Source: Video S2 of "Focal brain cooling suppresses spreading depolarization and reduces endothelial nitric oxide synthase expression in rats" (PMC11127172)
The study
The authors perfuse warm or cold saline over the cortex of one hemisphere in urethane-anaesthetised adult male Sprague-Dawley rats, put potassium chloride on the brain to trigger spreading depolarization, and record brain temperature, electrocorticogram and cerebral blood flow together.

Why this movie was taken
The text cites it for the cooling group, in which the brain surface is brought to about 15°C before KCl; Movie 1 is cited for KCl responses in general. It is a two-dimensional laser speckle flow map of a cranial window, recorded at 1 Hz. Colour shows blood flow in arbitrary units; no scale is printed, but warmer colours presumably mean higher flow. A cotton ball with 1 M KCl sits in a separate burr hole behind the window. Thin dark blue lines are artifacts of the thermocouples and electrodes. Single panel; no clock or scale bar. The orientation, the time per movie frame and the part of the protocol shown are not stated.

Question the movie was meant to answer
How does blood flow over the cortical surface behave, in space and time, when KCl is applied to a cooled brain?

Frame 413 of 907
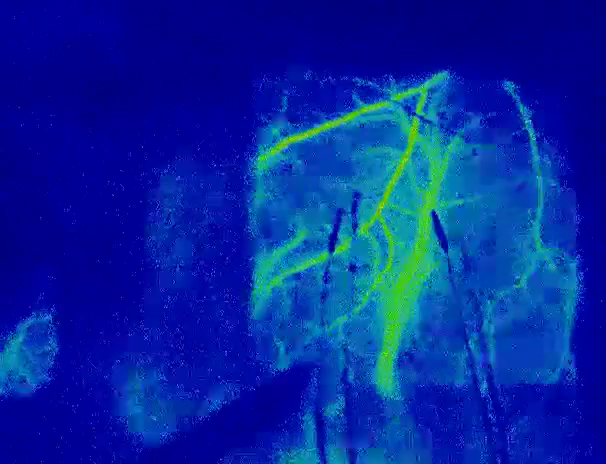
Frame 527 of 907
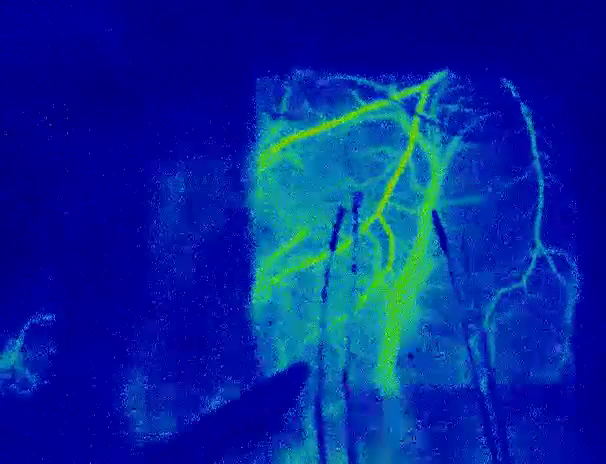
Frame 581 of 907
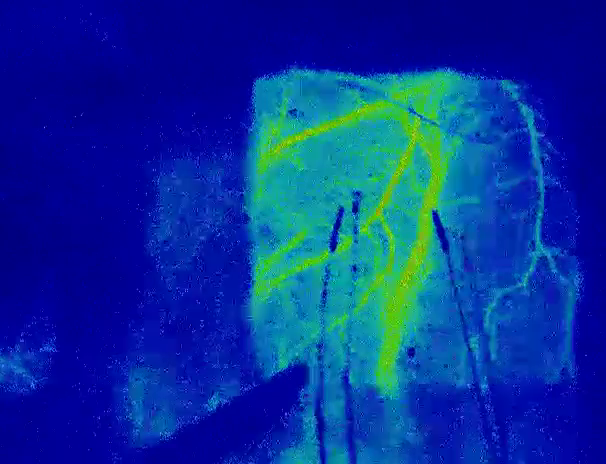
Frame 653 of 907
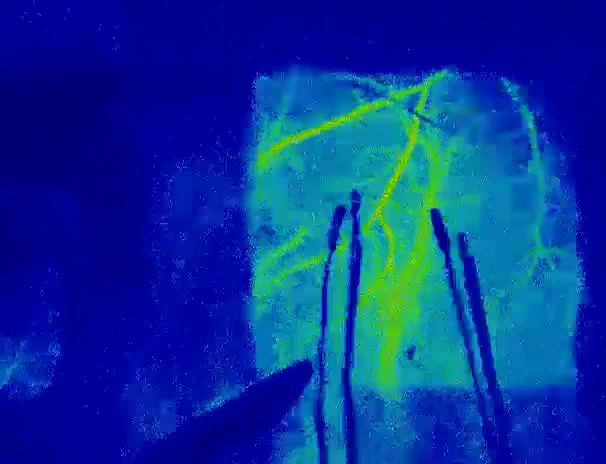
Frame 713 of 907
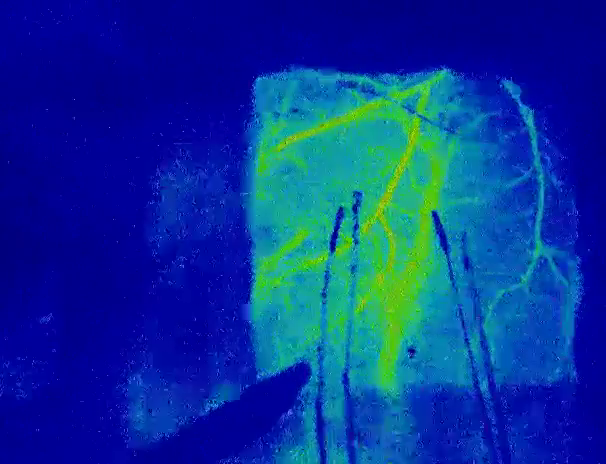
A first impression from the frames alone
The deep low-flow phase disappears while the hyperaemic surges persist or strengthen. Seen: after surges 1-3 (peaks near 171, 279, 377) the central tissue falls far below its frame 115 level (frames 229, 337, 413-441). After surges 4-6 (near 587, 729, 847) it stays at or above that level (622-699, 803, 881-907), and surge 6 is the highest. Known: oligaemia after the first depolarisation in rat cortex usually outlasts many minutes, and later waves ride on it. Inference: dilation and the later constriction are uncoupled here, and the constrictor component fades. Vasoconstrictor mediators may be exhausted, cortical temperature may be changing, or blood pressure may be drifting. A rising baseline would make later waves look purely hyperaemic, so a cold-brain response averaged across waves would mix two regimes.

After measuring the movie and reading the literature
Low blood flow after first surge wears off
In one chilled rat brain given repeated potassium, blood flow dropped to a low level after the first surge, stayed low beneath the next two, and was back at or above its starting level about half an hour later while surges of similar size went on; one warm brain showed a later and incomplete recovery.

Two tests came out against parts of the finding. The low phase is not rebuilt by each early surge: the first surge lowers the floor in 128 of 132 tissue blocks, the second in none, the third in 38. And the surges do not strengthen: later ones rise more than early ones in only 66 of 132 blocks. The tallest peak stands on a higher floor. The deciding records, DC potential, pressure and temperature of this animal after 45 minutes, are not published.

What survives is clear. After the first surge, 95% of blocks lie below the starting level; by frames 620-700 it is 18%, and later 2-3%. By a running-floor criterion 123 of 132 blocks recover, typically near frame 591. Hand-placed regions suggested that the left recovered about 100 frames before the right, but block medians differ little (587 and 603).

Matching the movie to the published cooled trace gives about 5 seconds per frame, and burr-hole transients in the warm movie give the same if they are the 15-minute doses. The movie then lies inside the cooling period, and recovery follows the first surge by about 35 minutes. Both clocks are inferences. Bone and far-field areas change little and the burr hole dims while the window brightens, so a simple gain change is unlikely, though bone and far field dip slightly in the first low.

The warm movie has the same shape with a later ending. About 20 waves ride on a low floor; only after the 17th gap does it climb, and just 24 of 121 blocks return to the start. Its last three waves are smaller than most earlier ones, so floor and rise are not wholly independent there.

The best reading is ordinary oligaemia after the first depolarization, wearing off while further waves arrive. It is known in rat to outlast 30 minutes with later waves riding on it (PMC6856663), and to last up to an hour (PMC10454766). Waning alone does not explain why 46% of blocks end clearly above the start; group rises in pressure and carbon dioxide may contribute. Later surges may also lack a full depolarization, since hyperaemias outnumber depolarizations in the cooled group, but that cannot be checked here. Exhaustion of a constrictor is untested.

The source figures, all opened, plot the early lows to 45 minutes and never the recovery or floor by wave number. What is new is small: the end of a known low phase, seen while surges continue, in one cooled animal. One warm animal with a different wave count cannot show that cold caused it. Averaging events one to seven would mix waves on a low floor with waves on a recovered one.

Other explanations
1. Later surges are hyperaemia without a full local depolarization, so no new oligaemia is triggered: about 18%, may act together with the best explanation. For: in Fig. 5A cooled SH is about 0.6-0.9 per 15 min at KCl-3 to KCl-5, SD about 0.25-0.4 (by eye). Against: surge 2 also adds no new low in 132 of 132 blocks, so lack of a new low does not mark an event without depolarization; authors attribute missed coupling to sensor sensitivity. The needed DC trace after 45 min is not published.
2. Systemic drift: about 10% as main cause, more as part of the late overshoot. For: cooled-group pressure 75.6 to 80.0 mmHg and PCO2 34.4 to 39.5 mmHg between samples 1 and 2 (Table 1); block recovery medians differ little between left and right (587, 603). Against: spread of recovery 487-746 across blocks and a patchy end state. Animal's own trace not available.
3. Temperature change: about 4%. Against: fitted clock keeps the movie inside cooling; Fig. 3 temperature flat to 45 min. Not shown later for this animal.
4. Optical gain, saline depth or display: about 5%. Against: bone 0.043 pre, 0.032 first low, 0.041 end; far field 0.0120, 0.0109, 0.0125; burr hole falls 0.29 to 0.02 while the window rises. The small bone and far-field dips in the first low go with it and are a partial point for this rival. Local static scatter under the Parafilm not excluded.
5. Vasoconstrictor exhaustion as a specific cause: about 3%; no data here.

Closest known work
Nearest: PMC6856663 (opened, passages): rat, KCl SD, laser speckle; oligaemia after SD1 (65% of baseline) outlasts 30 min, unresolved at 15-min intervals, recurrent SDs ride on it with strong hyperaemia. Same: first wave sets the low floor, later waves ride on it. Left as new: the floor recovering while waves continue, at about 15°C, in one animal.
PMC10454766 (opened, passages): mouse; constriction, hyperaemia and oligaemia as separate components, oligaemia up to an hour. Differs: TRPC3 genetics, no cooling.
PMC4979027 (opened, passages): rat; EP4 block lowers hyperaemia and deepens oligaemia; cites 20-HETE. Differs: drugs.
PMC9714680, PMC3885400: search abstracts only, not opened.
PMC11127172 (source): early lows plotted, recovery not.

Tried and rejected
Three separate low phases each made by a surge: rejected for most tissue (surge 2 deepens 0/132 blocks, surge 3 38/132). 'Surges strengthen': rejected (66/132). Strong left-before-right recovery: held in hand-placed regions, weakened by the block test (587 and 603). Step from handling at frames 527-620: none identified in the frames viewed; whole-frame spikes every 60 frames fit video keyframes (inference). Rewarming inside the movie: not supported by the fitted clock. Absence in the warm movie: not absent, but mostly incomplete. Propagation speed: half-rise maps too noisy, not used. Tests needed but not possible here: DC potential, arterial pressure and temperature of this animal after 45 min; raw speckle; further cooled animals; constrictor blockade.

